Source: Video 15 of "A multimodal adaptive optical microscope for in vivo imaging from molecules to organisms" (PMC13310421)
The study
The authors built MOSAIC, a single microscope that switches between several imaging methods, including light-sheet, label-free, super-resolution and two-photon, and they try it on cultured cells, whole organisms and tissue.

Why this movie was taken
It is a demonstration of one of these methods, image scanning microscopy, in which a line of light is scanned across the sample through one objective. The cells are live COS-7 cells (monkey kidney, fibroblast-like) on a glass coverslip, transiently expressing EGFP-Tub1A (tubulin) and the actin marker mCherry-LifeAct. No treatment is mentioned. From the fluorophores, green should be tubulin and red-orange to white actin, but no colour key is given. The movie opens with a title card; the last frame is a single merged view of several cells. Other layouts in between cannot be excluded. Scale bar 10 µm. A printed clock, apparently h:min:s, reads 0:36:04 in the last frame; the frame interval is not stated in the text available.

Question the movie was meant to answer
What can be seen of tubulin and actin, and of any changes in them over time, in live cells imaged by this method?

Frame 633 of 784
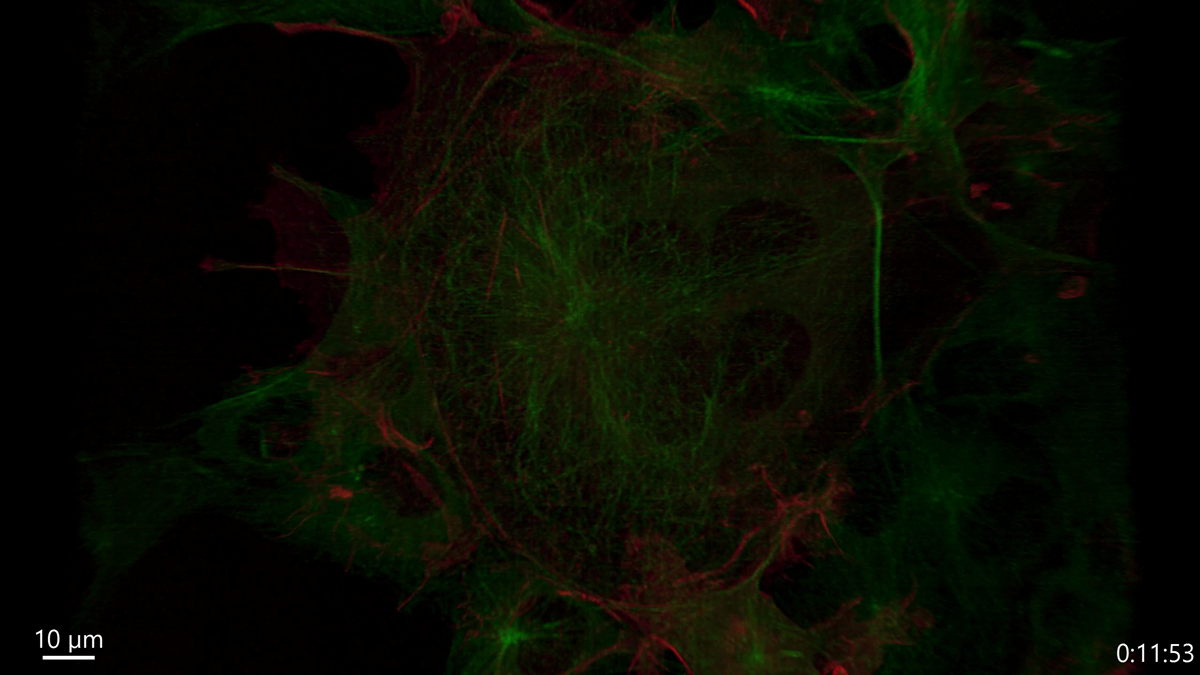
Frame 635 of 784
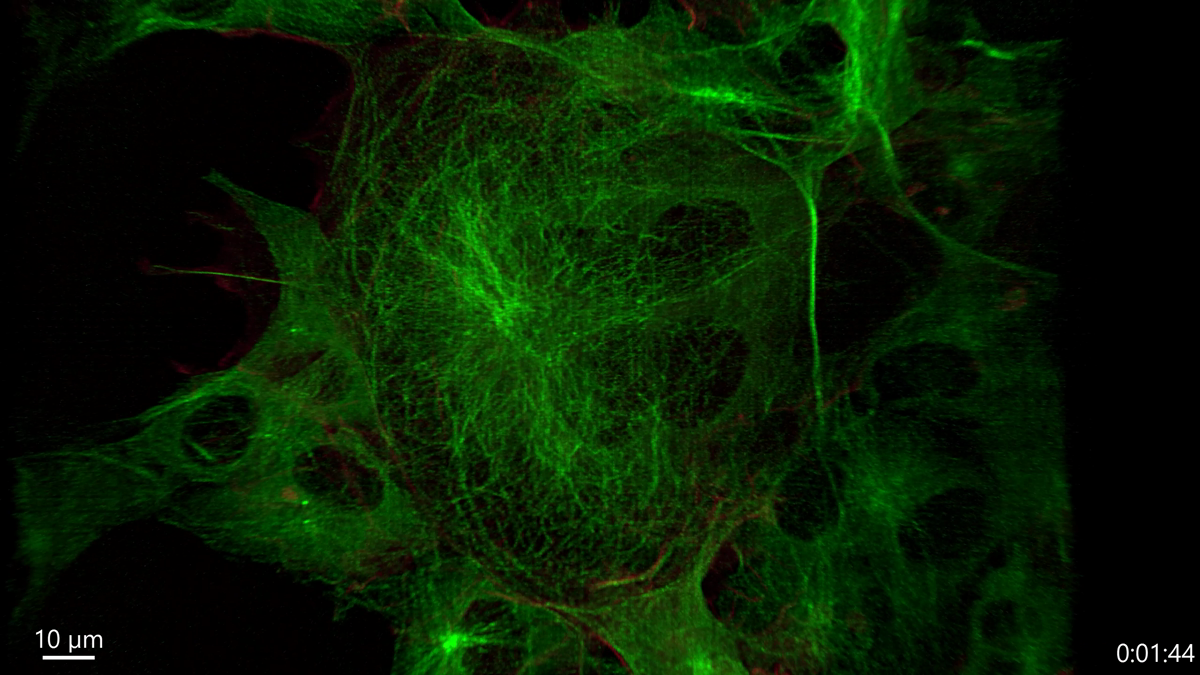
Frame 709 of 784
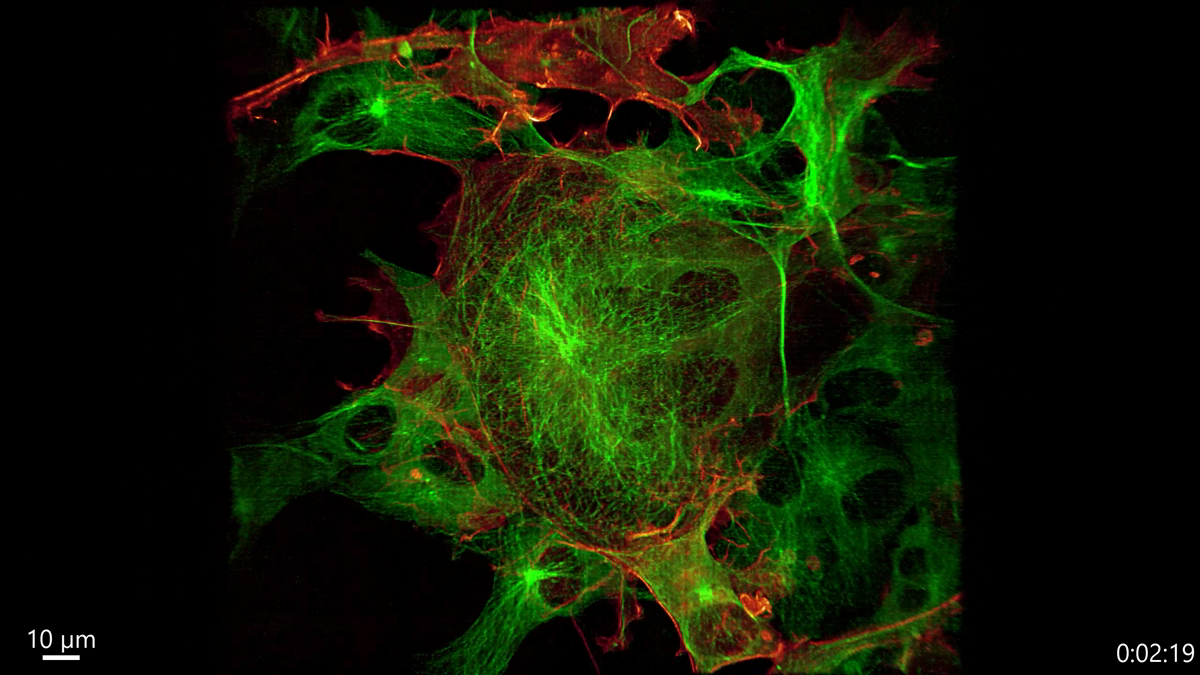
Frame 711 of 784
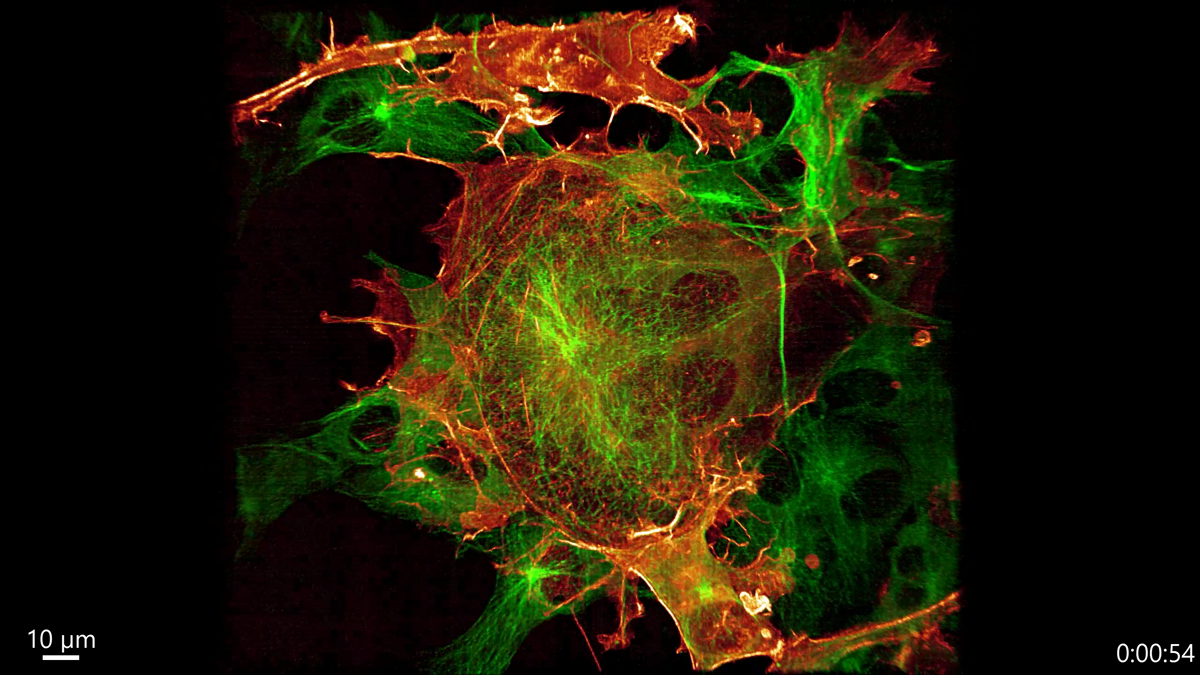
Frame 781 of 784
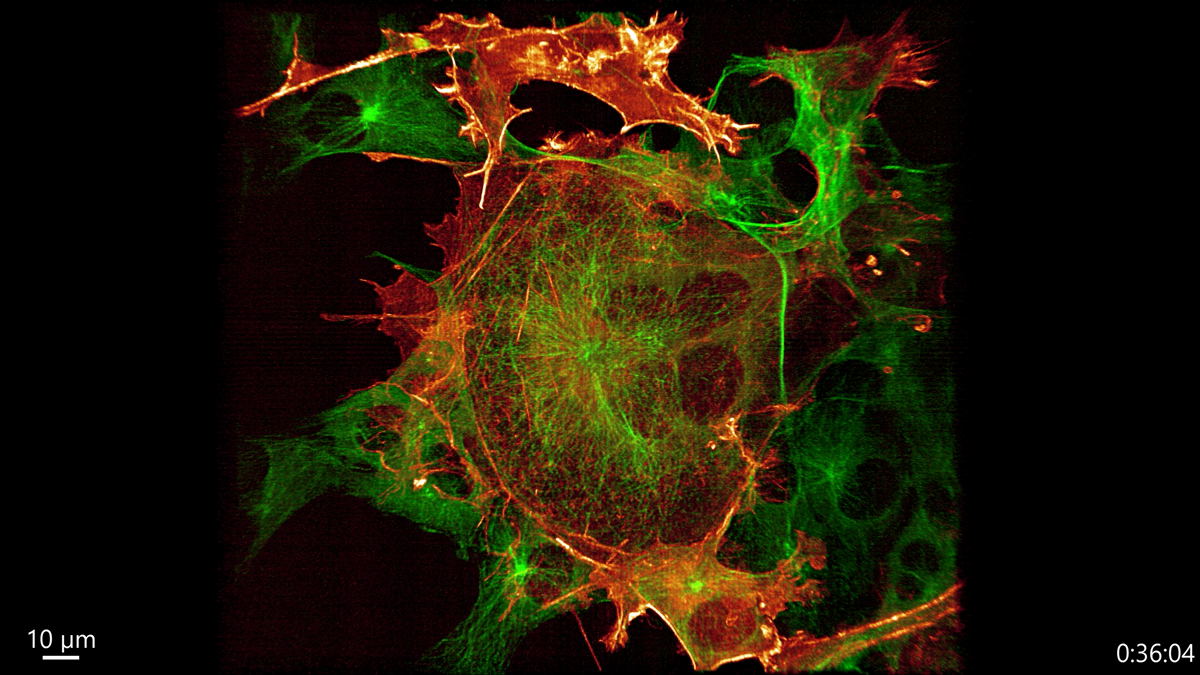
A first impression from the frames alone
Microtubule array changes from a one-sided sheaf to a radial aster while its focus shifts toward the nuclei past stationary stress fibres. Seen: at 1:44 to 7:00 a dense sheaf runs up and left from the focus. By about 20 min it is a fan, and by 34 to 36 min the array is nearly even around a compact point. The notes put the focus about 6 µm nearer the nuclei, while the V-shaped stress fibres and the straight tubulin process barely move and compact foci in neighbouring cells look steady. Established: dynein pulling can centre centrosomes. Inference: a very large, probably multinucleate cell is recentring its organiser, with pulling rebalanced as the sheaf disperses and without the basal actin bundles being carried along. The order of cause is unknown: the sheaf may splay because the focus moves, or the reverse.

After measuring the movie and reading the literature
A cell's lopsided microtubule array evens out
In one very large four-nucleus cell, a thick one-sided bundle of microtubules thins out over about 35 minutes, and the point from which they radiate drifts a few micrometres across stationary actin cables, as similar points in neighbouring cells also do.

What cannot be tested comes first: the movie has no centrosome marker, no depth over time, no motor or myosin inhibition and no second such cell. Recentring by dynein and force rebalancing therefore remain guesses about one cell.

What is seen is this. A large cell with four nuclei has one dominant point from which microtubules radiate. At the start a dense sheaf runs up and left from it; over 11 volumes, about 3.5 minutes apart and not blended, the sheaf thins into a fan. Around a fixed point, signal in the upper-left octant falls by a third and the whole annulus by about 16%, mostly within 10 minutes. Some of that is the focus itself moving: when the centre is followed, the brightest-octant ratio still falls (1.38 to 1.19), but the vector measure hardly changes (0.078 to 0.065). Of four neighbouring asters, one also becomes more even, two stay flat and one becomes less even, so fading alone does not produce it everywhere. At time zero the sheaf lies in mid-stack.

The focus shifts less surely than claimed. Brightness and template measures give 4.4-5.7 µm. Filament directions give 1.9-5 µm, also without the sheaf sector, with about 1 µm error per frame. I give 2-5 µm.

The references tell against the stronger story. Stress fibres do stay put, three of three groups within 0.8 µm, which rules out stage drift. But right-hand nuclear edges move the same way in five of five bands, by 0.7-2.9 µm, so approach to the nuclei may be near zero. Three of four neighbouring foci move about 3 µm; they are not steady. Weak patch tracking suggests that the network left of and at the focus moves right as well. Movement of the whole network or inner cytoplasm over fixed actin is therefore a serious rival, at about 30%. The order of sheaf loss and shift cannot be resolved.

The paper uses the video to show image quality. Its one matching figure, Supplementary Fig. 22, shows actin at one time; Figs 2 and 5, opened as well, show other samples. Centrosome centring, its dependence on array asymmetry, and unprovoked interphase motion are already described. What is left as new is the instance: one four-nucleus cell, seen beside stationary actin. I score it low, as a single case of known behaviour.

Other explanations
1. The microtubule network or inner cytoplasm moves as a body over fixed basal actin (about 30%). For: right nuclear edges move right in 5 of 5 bands; tracked tubulin patches around and left of the focus move right 4-10 µm. Against: patch matches are weak (mean correlation mostly 0.6-0.8, filaments turn over, tracks can wander), patch directions differ across the cell, and nuclear edges move less than most focus estimates. Test run in a check: it did not exclude this rival and favours network motion somewhat.

2. Stationary centrosome with only the brightest overlap moving (about 12%). For: in the first volume the bright blob lies along the sheaf; orientation centroids move less than brightness. Against: convergence without the sheaf sector moves too.

3. Imaging artefact from focal drift, bleaching, scaling or splicing (about 8%). For: tilted sample with the cell top cut in the first slices; paper states fast ISM bleaching; 1 of 4 neighbours also loses one-sidedness. Against: three neighbours do not; loss is in one sector; actin fibres stay visible. Depth over time cannot be checked.

4. Light damage or tubulin overexpression as the trigger: untested, no low-dose or untransfected control; compatible with the above.

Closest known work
PMC7348834 (opened), nearest: review of centrosome centring and shifting. Same: interphase centrosomes sit near the centre of the actin-bundle-free zone and shift when the array is made asymmetric, through dynein and myosin. Differs: the passages read concern perturbed cells or cytoplasts, not spontaneous loss of a sheaf in a four-nucleus cell.

PMC10488117 (opened): interphase centrosomes tracked in living U2OS cells every 150 s for 125 min; they move, often around the nucleus. Same: unprovoked motion on this time scale. Differs: true centriole marker, no whole array or actin.

PMC6698575 (not opened; abstract opening only): non-centrosomal microtubules as a possible source of array asymmetry in 3T3 fibroblasts.

Left as new: only the instance, one four-nucleus cell with sheaf dispersal and a focus shift seen beside stationary actin fibres. No general statement.

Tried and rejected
Frame blending: rejected, volumes are held and switched. Threshold segmentation of nuclei: unreliable, areas jump as filaments cross. Smallest-radius convergence (10-60 px): noisy. Cumulative nuclear templates: disagree in sign with direct matching. Dense tubulin patch tracking as a test of block motion: directions vary and correlations are weak, so used only as a caution. Vector strength around the convergence point: little trend (0.078 to 0.065), a result against a strong change in one-sidedness once the centre is followed. Other movies: only Video 1 opened; the table gives the rest other samples or labels.

